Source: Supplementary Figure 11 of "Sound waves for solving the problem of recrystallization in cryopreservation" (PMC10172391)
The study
The authors slow-freeze Caenorhabditis elegans (N2 strain, all growth stages mixed, about 200 worms per plate) in 15% glycerol at -0.6 °C/min to -80 °C and store them for 48 h. They then rewarm them with high intensity focused ultrasound (HIFU) at different powers and exposure times, with standard rewarming in air or a 37 °C water bath as comparison.

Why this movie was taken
It shows worms from a plate that had been frozen and rewarmed with HIFU; the text cites it when discussing adults. After rewarming, worms were put on a plate with food and checked for mobility at once and after 24 h, and for reproduction. Single panel, apparently transmitted light, no fluorescent marker mentioned. The warming rate and exposure used for this plate, the time since rewarming, the frame interval and the scale are not given for the movie, and no clock or scale bar is visible in the first and last frames.

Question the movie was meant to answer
In what condition are the worms after freezing and HIFU rewarming, and is there any movement?

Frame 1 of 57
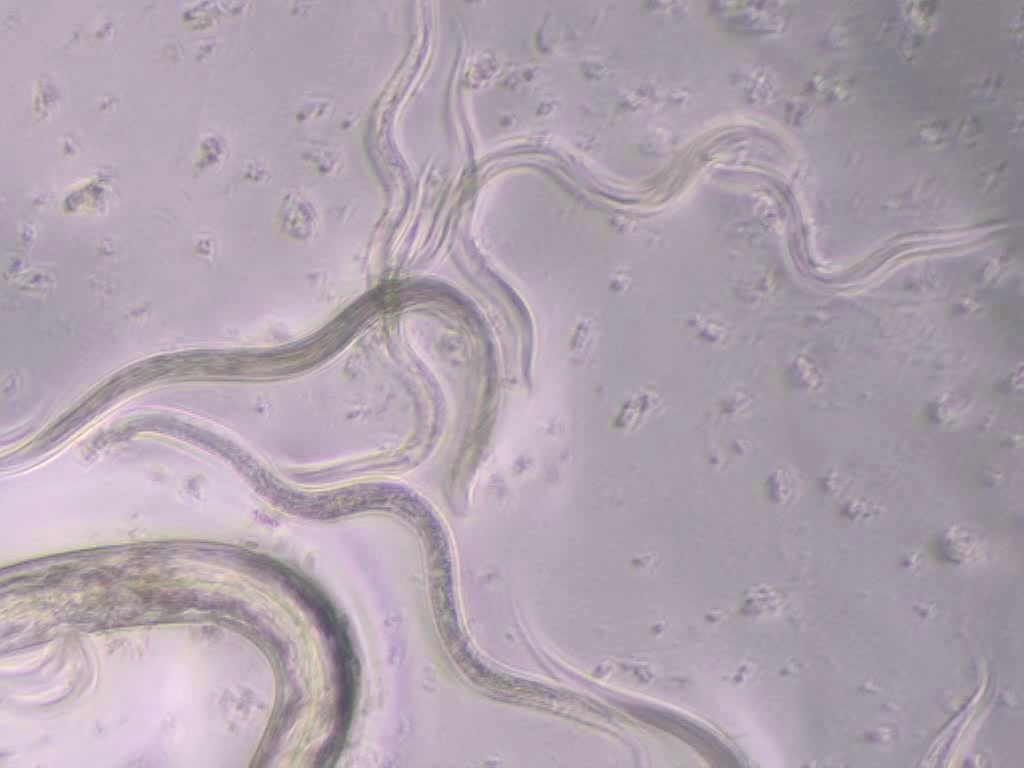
These are C. elegans of mixed stages: a thick adult lies bent at the edge of the group, with slimmer, younger worms and thin, pale larvae crossing one another nearby. Each worm is a fluid-filled tube under pressure, held in by an elastic cuticle. Motor neurons contract the dorsal and ventral body-wall muscles in alternation, and the bends travel along the body as a crawling wave. Movement therefore tests several things at once: intact membranes, working synapses, ATP supply and a sealed cuticle.

Slow freezing with glycerol threatens all of these through ice, dehydration and concentrated solutes. Warming adds the risk of ice recrystallising, which fast ultrasound heating should limit, though excess heat or mechanical stress could itself do harm.

At this moment most bodies look continuous and turgid, and several hold smooth sinusoidal bends, as crawling worms do. That posture suggests preserved muscle tone but does not prove life, since a dead worm can keep its shape. The adult's outline is intact around dense, granular contents, probably gut and gonad. One mid-sized worm is also granular, and its ragged-looking end could be damage or adhering debris. Whether any nerve–muscle circuit is working cannot be judged until the worms' shapes change.

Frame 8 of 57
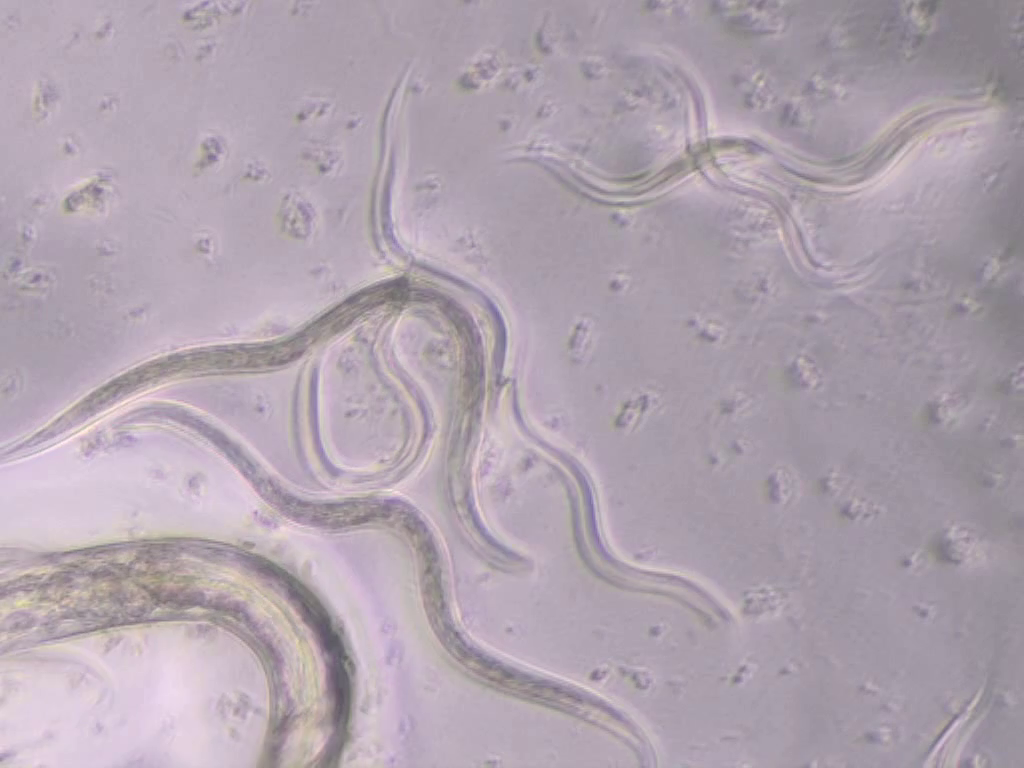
At least some of these worms are alive, with nerve and muscle working: several younger animals now crawl while the debris around them stays put, which rules out flow or drift of the whole plate. One larva slides out past the bent mid-sized worm on to open ground in a smooth sinusoid, and a second follows its flank. Farther off, two larvae part, each putting out a new tip in the opposite direction and drawing the rest of its body along existing curves. That track-following is normal low-slip crawling: alternating dorsal and ventral contractions pass along the body and push against the surface. It needs excitable membranes, synapses and ATP. The first few images repeat, so the still start says nothing about activity.

The mid-sized worm extends and re-bends its free end. The larva lying in its bend lifts a blunt end off the granular worm and curls it upward into a loop. The granular worm's "ragged" end was debris, since a smooth outline now lies clear of it. The adult shifts only slightly, so its own muscle activity remains uncertain.

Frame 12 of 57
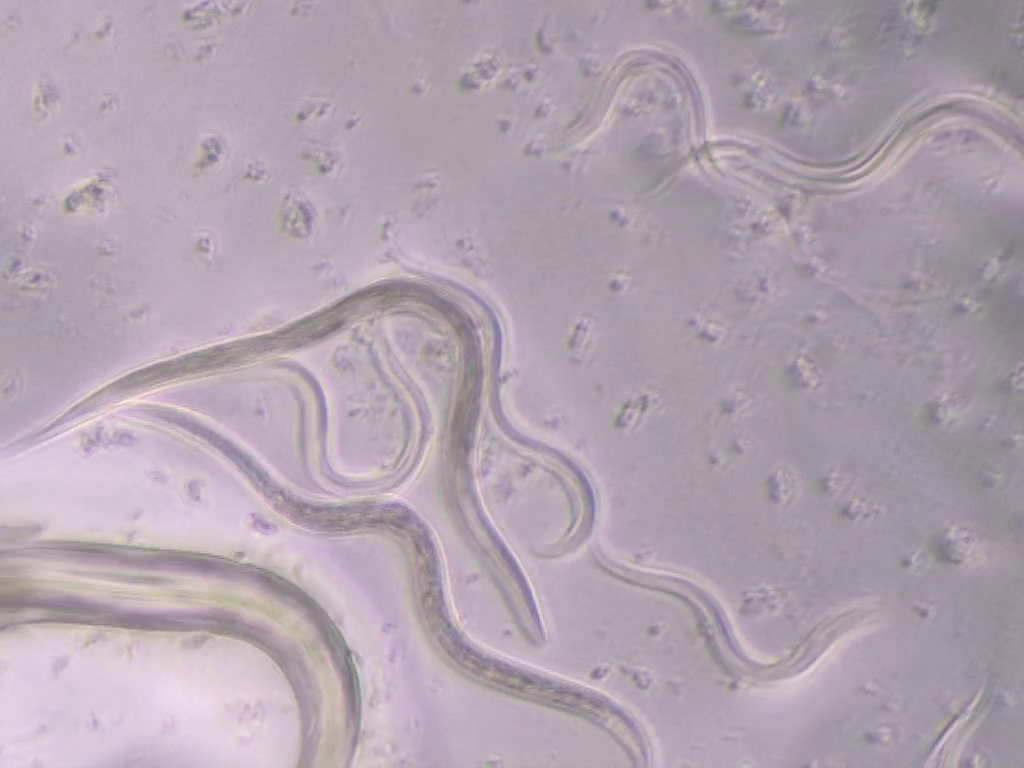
The adult is now crawling, which settles the earlier doubt. Its dense, granular region slides along the body's own track and out of view, and a clearer stretch follows through almost the same bend. Its contents smear lengthwise while nearby debris stays sharp, so this is motion rather than lost focus. Such track-following means body-wall muscles are passing bends along the body. Which end leads is out of view.

The granular worm is moving too, much more slowly. Its gut contents slide toward its unseen end by a little over half a body width, and a longer clear stretch appears behind the debris. The body keeps its curve as it slips through, so its own muscle is the likeliest cause, although drag from the mid-sized worm alongside is possible.

The mid-sized worm also advances: its tapered end, probably the tail, is drawn in as the blunter tip pushes out and straightens. Two larvae follow one another past its flank, the leader adding a fresh bend and the follower hooking its tip sharply, perhaps steering or exploring. The looped larva turns its blunt end along the mid-sized worm's flank, and the distant pair continue in opposite directions.

Coordinated locomotion thus survives in larvae and an adult alike.

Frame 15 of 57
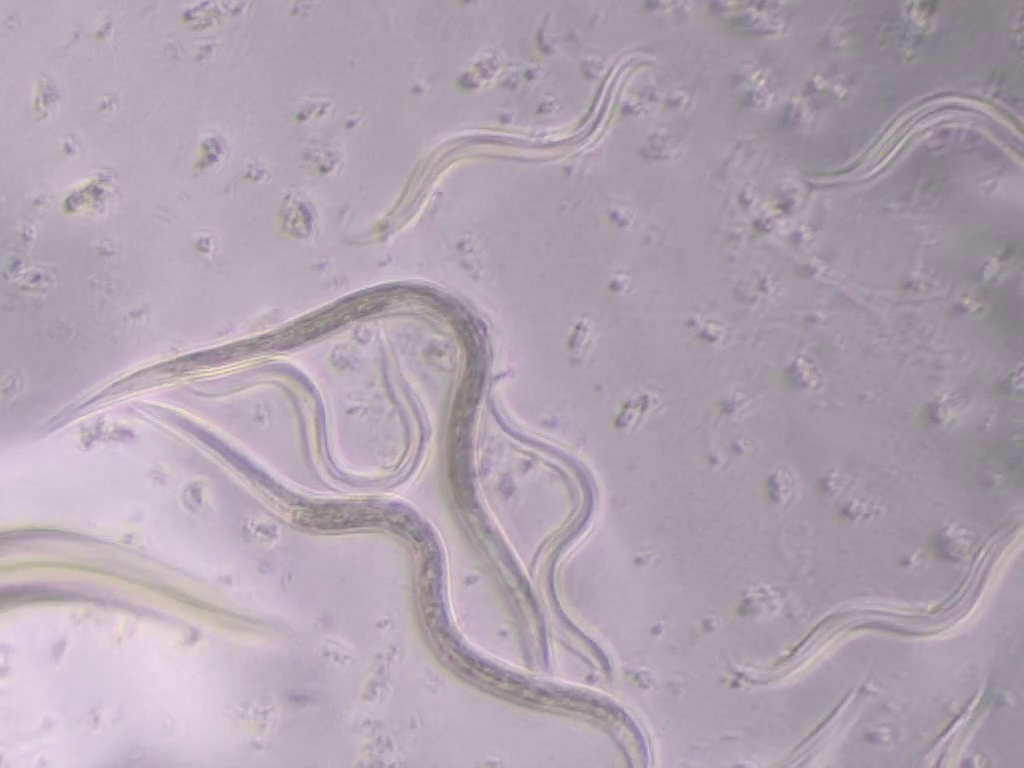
Crawling is now sustained across stages. The adult draws almost its whole remaining length along its curve, and a long tapered end follows, probably the tail, which would make this forward crawling. The leading larva carries its bends out of view, while its follower releases its hook, swings into a new bend and passes the mid-sized worm's tip. Steering is thus coupled to propulsion. The distant pair have fully separated, each following its own track.

The mid-sized worm creeps forward, drawing in its tail until its blunt tip meets the granular worm. The granular worm's gut slides on by about another half body width, leaving a longer clear end that straightens. The sharp change to granular contents is probably the pharynx–intestine junction, marking the clear end as the head, so this worm is backing up. Its slide began before its neighbour's tip arrived, which favours its own muscle over a push.

The looped larva feeds its blunt end along the mid-sized worm's flank as its other end shrinks to a fine point inside the loop. That point is probably the tail, so this too is forward crawling.

All worms appear to halt together midway, more likely a repeated frame than a shared pause.

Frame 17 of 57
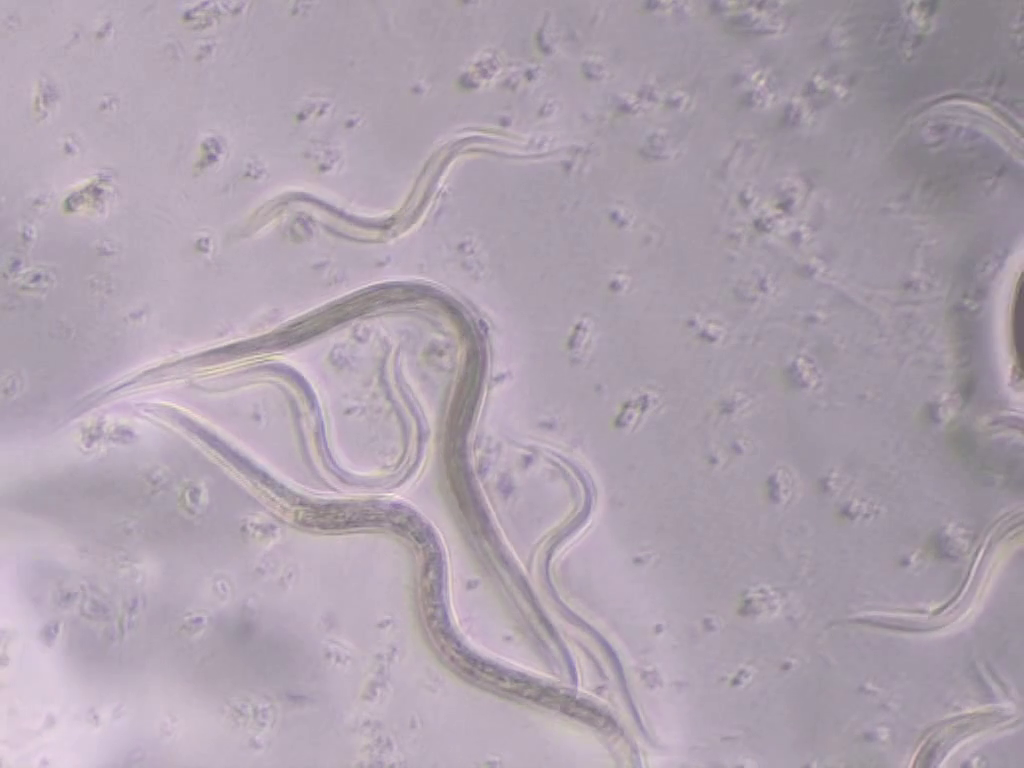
Propulsion continues across body sizes, and the adult's tapering end now leaves view along its own track. That fits sustained crawling driven by body-wall muscle rather than a single post-thaw twitch.

The free larva beyond the group shows the wave most clearly: its leading end hooks as it reaches a debris clump, then passes over it and straightens out ahead. The trailing end is pulled through bends the front has already made, so new bends arise at the front and pass backward, probably through local motor circuits coupled by stretch sensing, as known from other work. The larvae on the far side also withdraw along their curves.

The mid-sized worm creeps on, its blunt tip now overlapping the granular worm, while the slim larva beside it slides ahead. The granular worm, which had been backing up, almost stops: its gut contents barely shift and its head end stays put. Since it moved before its neighbour reached it and pauses while being overlapped, the contact does not seem to be driving it. The looped larva barely re-bends.

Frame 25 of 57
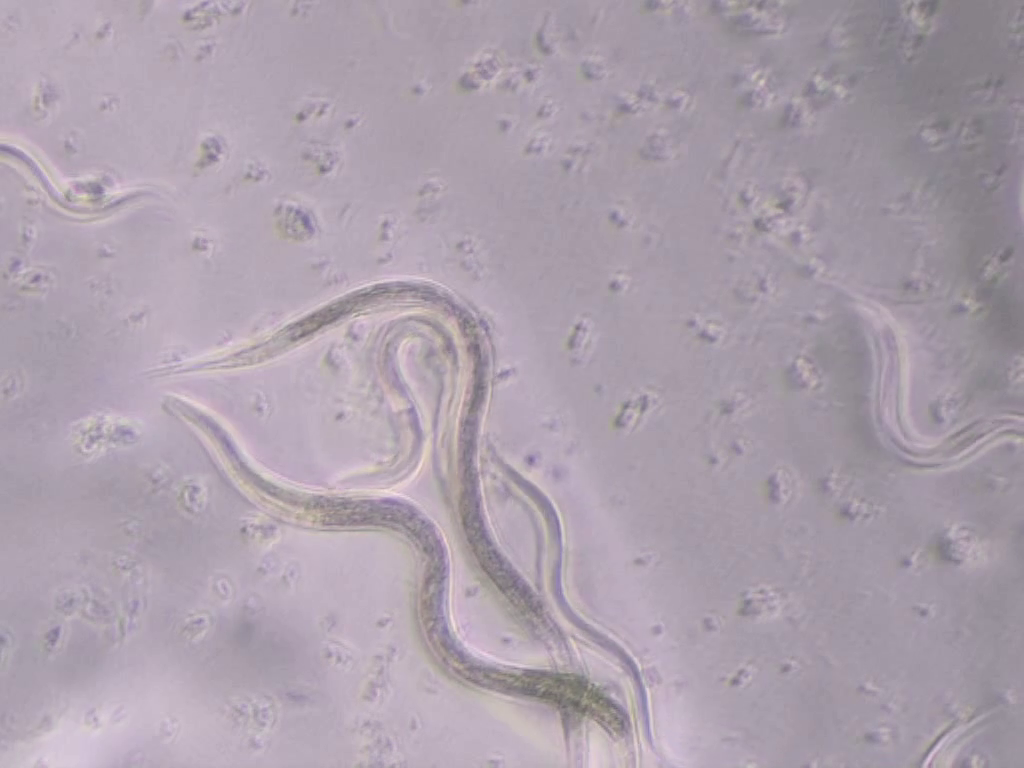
The granular worm is clearly alive. It backs up again by about half a body width early in the interval, then stops, while its clear head end bends to one side and swings back toward its earlier line. The tip is free of its neighbours as it turns, so local muscle contraction explains this. Head bending without a wave along the body is a state worth watching: in other work, worms lacking all premotor interneurons keep oscillating the head but fail to propagate the bend (PMC5780044). Here the worm has just propelled itself, so idling is at least as likely as injury.

The mid-sized worm keeps drawing its tapered tail through the same bend while its front passes across the granular worm. The looped larva switches direction. Its fine-pointed end, probably the tail, folds into a tight hairpin and runs down the mid-sized worm's flank, while the blunt end that led before is pulled in behind, so it now seems to be backing.

The free larva snakes past a debris clump and is leaving view, while another worm crawls in from the far side. Beside the mid-sized worm, a slim body withdraws and one later re-extends, either a reversal or a second larva.

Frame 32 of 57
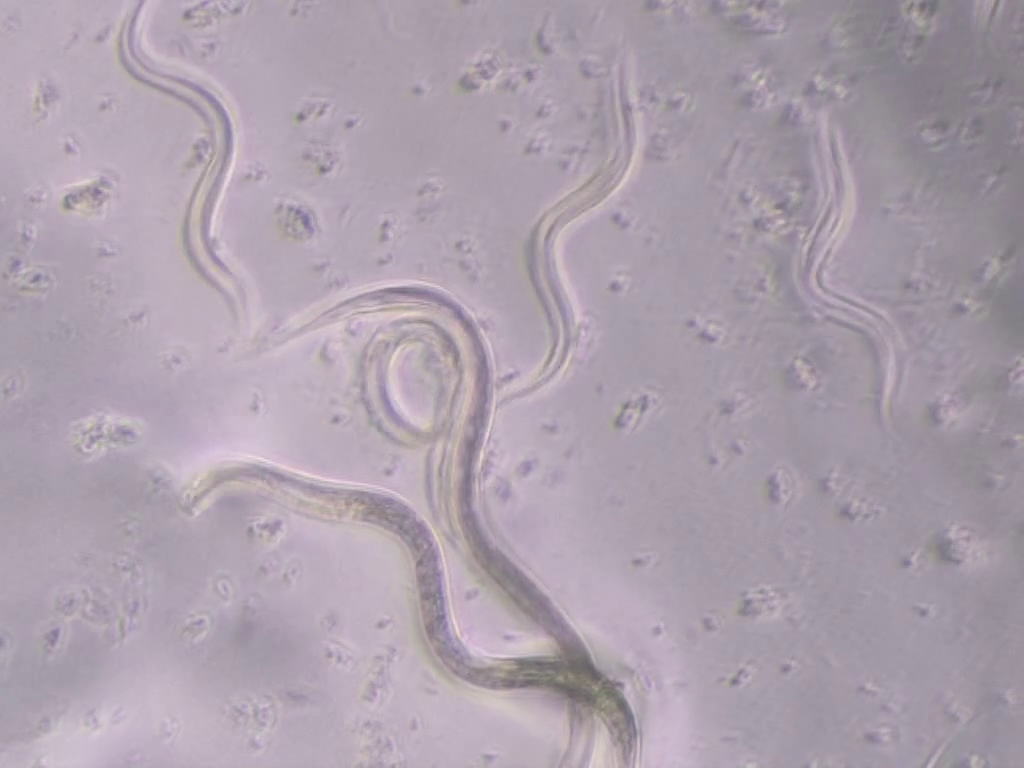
The granular worm backs up once more, by roughly half a body width, its gut contents smearing and then settling farther from the head. Its head end swings across a wide arc and hooks sharply at the end of the interval, with no crawling neighbour touching the tip. Body and head muscle are therefore both active, though it still travels far less than the others.

The slim larva beside the mid-sized worm shows complete forward locomotion. Its tip emerges at the flank, new bends form ahead, and the thin tail threads through the same curves until nearly clear. Two more worms cross open ground, one meeting the mid-sized worm's tail, which is drawn in fastest late on.

The looped larva stops backing. The blunt end it had been pulling in, probably the head, now sweeps round into a round coil while the pointed end still lies along the mid-sized worm's flank. A deep bend after a reversal is a normal way to reorient: in other work, backward escape is often coupled with a sharp omega turn (PMC6062986). Whether this coil is such a turn or impaired coordination is not yet clear.

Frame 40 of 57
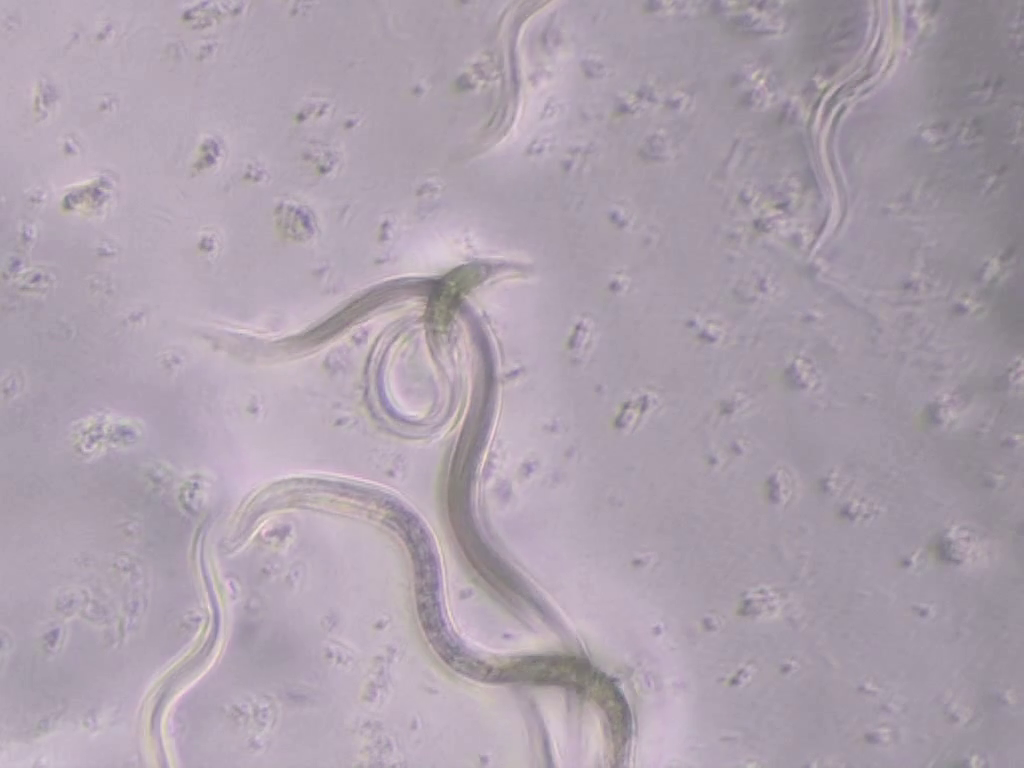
A larger animal now backs up as well. The mid-sized worm, which had been drawing its tail in, pauses and then late on pushes the tail out into a new bend while its body contents smear lengthwise and its front withdraws over the granular worm. This points to a reversal; in other work, A-class motor neurons generate the backward rhythm and AVA interneurons regulate it (PMC5780044).

The looped larva drives its blunt end round the coil and across the mid-sized worm's flank to emerge on open ground, while its pointed end slips back up the flank. It has resumed crawling in its first direction, so its backing and coiling together form a directed turn, which weakens my worry about impaired coordination.

Another larva crawls across the granular worm's head and away. That head straightens, then bends deeply and pulls back as the larva clears it. This could be touch-evoked withdrawal, but the timing alone cannot prove it. Most of the granular worm's body now holds its place. The worms on the far side keep crawling out of view.

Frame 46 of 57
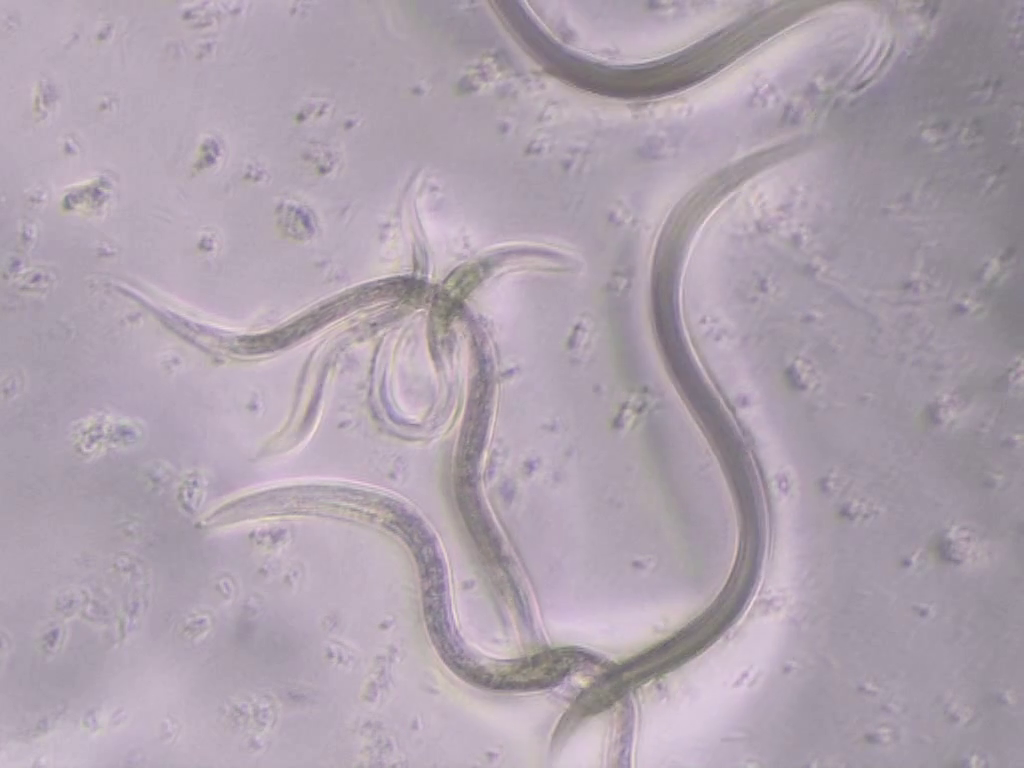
Whole-body forward crawling now shows in a thick, late-stage worm, probably a late larva or young adult. It slides out over the granular worm, its front swinging into new bends while the rest threads through the same curve until the tapering rear comes into view. The bend holds its place on the plate as the body streaks through it, so muscle along almost the full length is relaying the wave with little slip. A similarly thick worm enters late from the far side, its front curving across open ground.

The mid-sized worm finishes the reversal suspected earlier: its tail extends, then its contents sharpen as it stops, with its clear head end still lying across the granular worm. Pausing after backing up fits a switch in motor state rather than failure, since it had crawled well before.

A slim larva reaches its flank, passes beneath or over it and emerges on the other side, while the looped larva extends its tip further. The granular worm's head straightens once its neighbour has left, but its body stays put, so the backing it showed earlier has stopped.

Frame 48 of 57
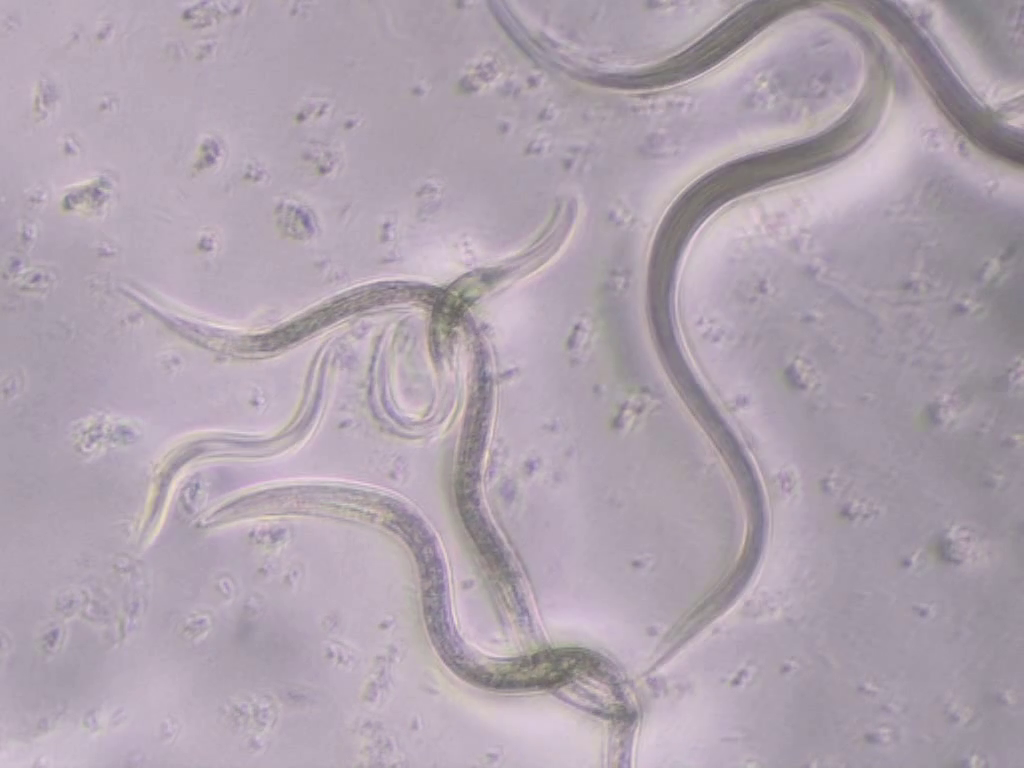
Forward crawling runs at full body length in three animals at once, so the recovered motor circuits are sustaining repeated wave cycles rather than isolated twitches. The thick worm draws its whole rear off the granular worm, down to the finely pointed tail, while its front makes a fresh bend toward the second thick worm. Most of its travel comes early, and its older bends hold their place as the body slips through them. The second worm drives its front across open ground and out of view, with its tapering rear following the same curve.

The slim larva completes its crossing of the mid-sized worm's flank: its tail is pulled under as its head swings, then extends in new bends past the granular worm's head. That head does not visibly respond, perhaps because the contact is light or absent.

The looped larva re-aims only its free tip while its coil stays put, which looks like head exploration without propulsion. The mid-sized worm likewise holds its body and tail nearly still while its clear head tip, reaching past the granular worm, swings to a new angle. Both animals are pausing, not inert.

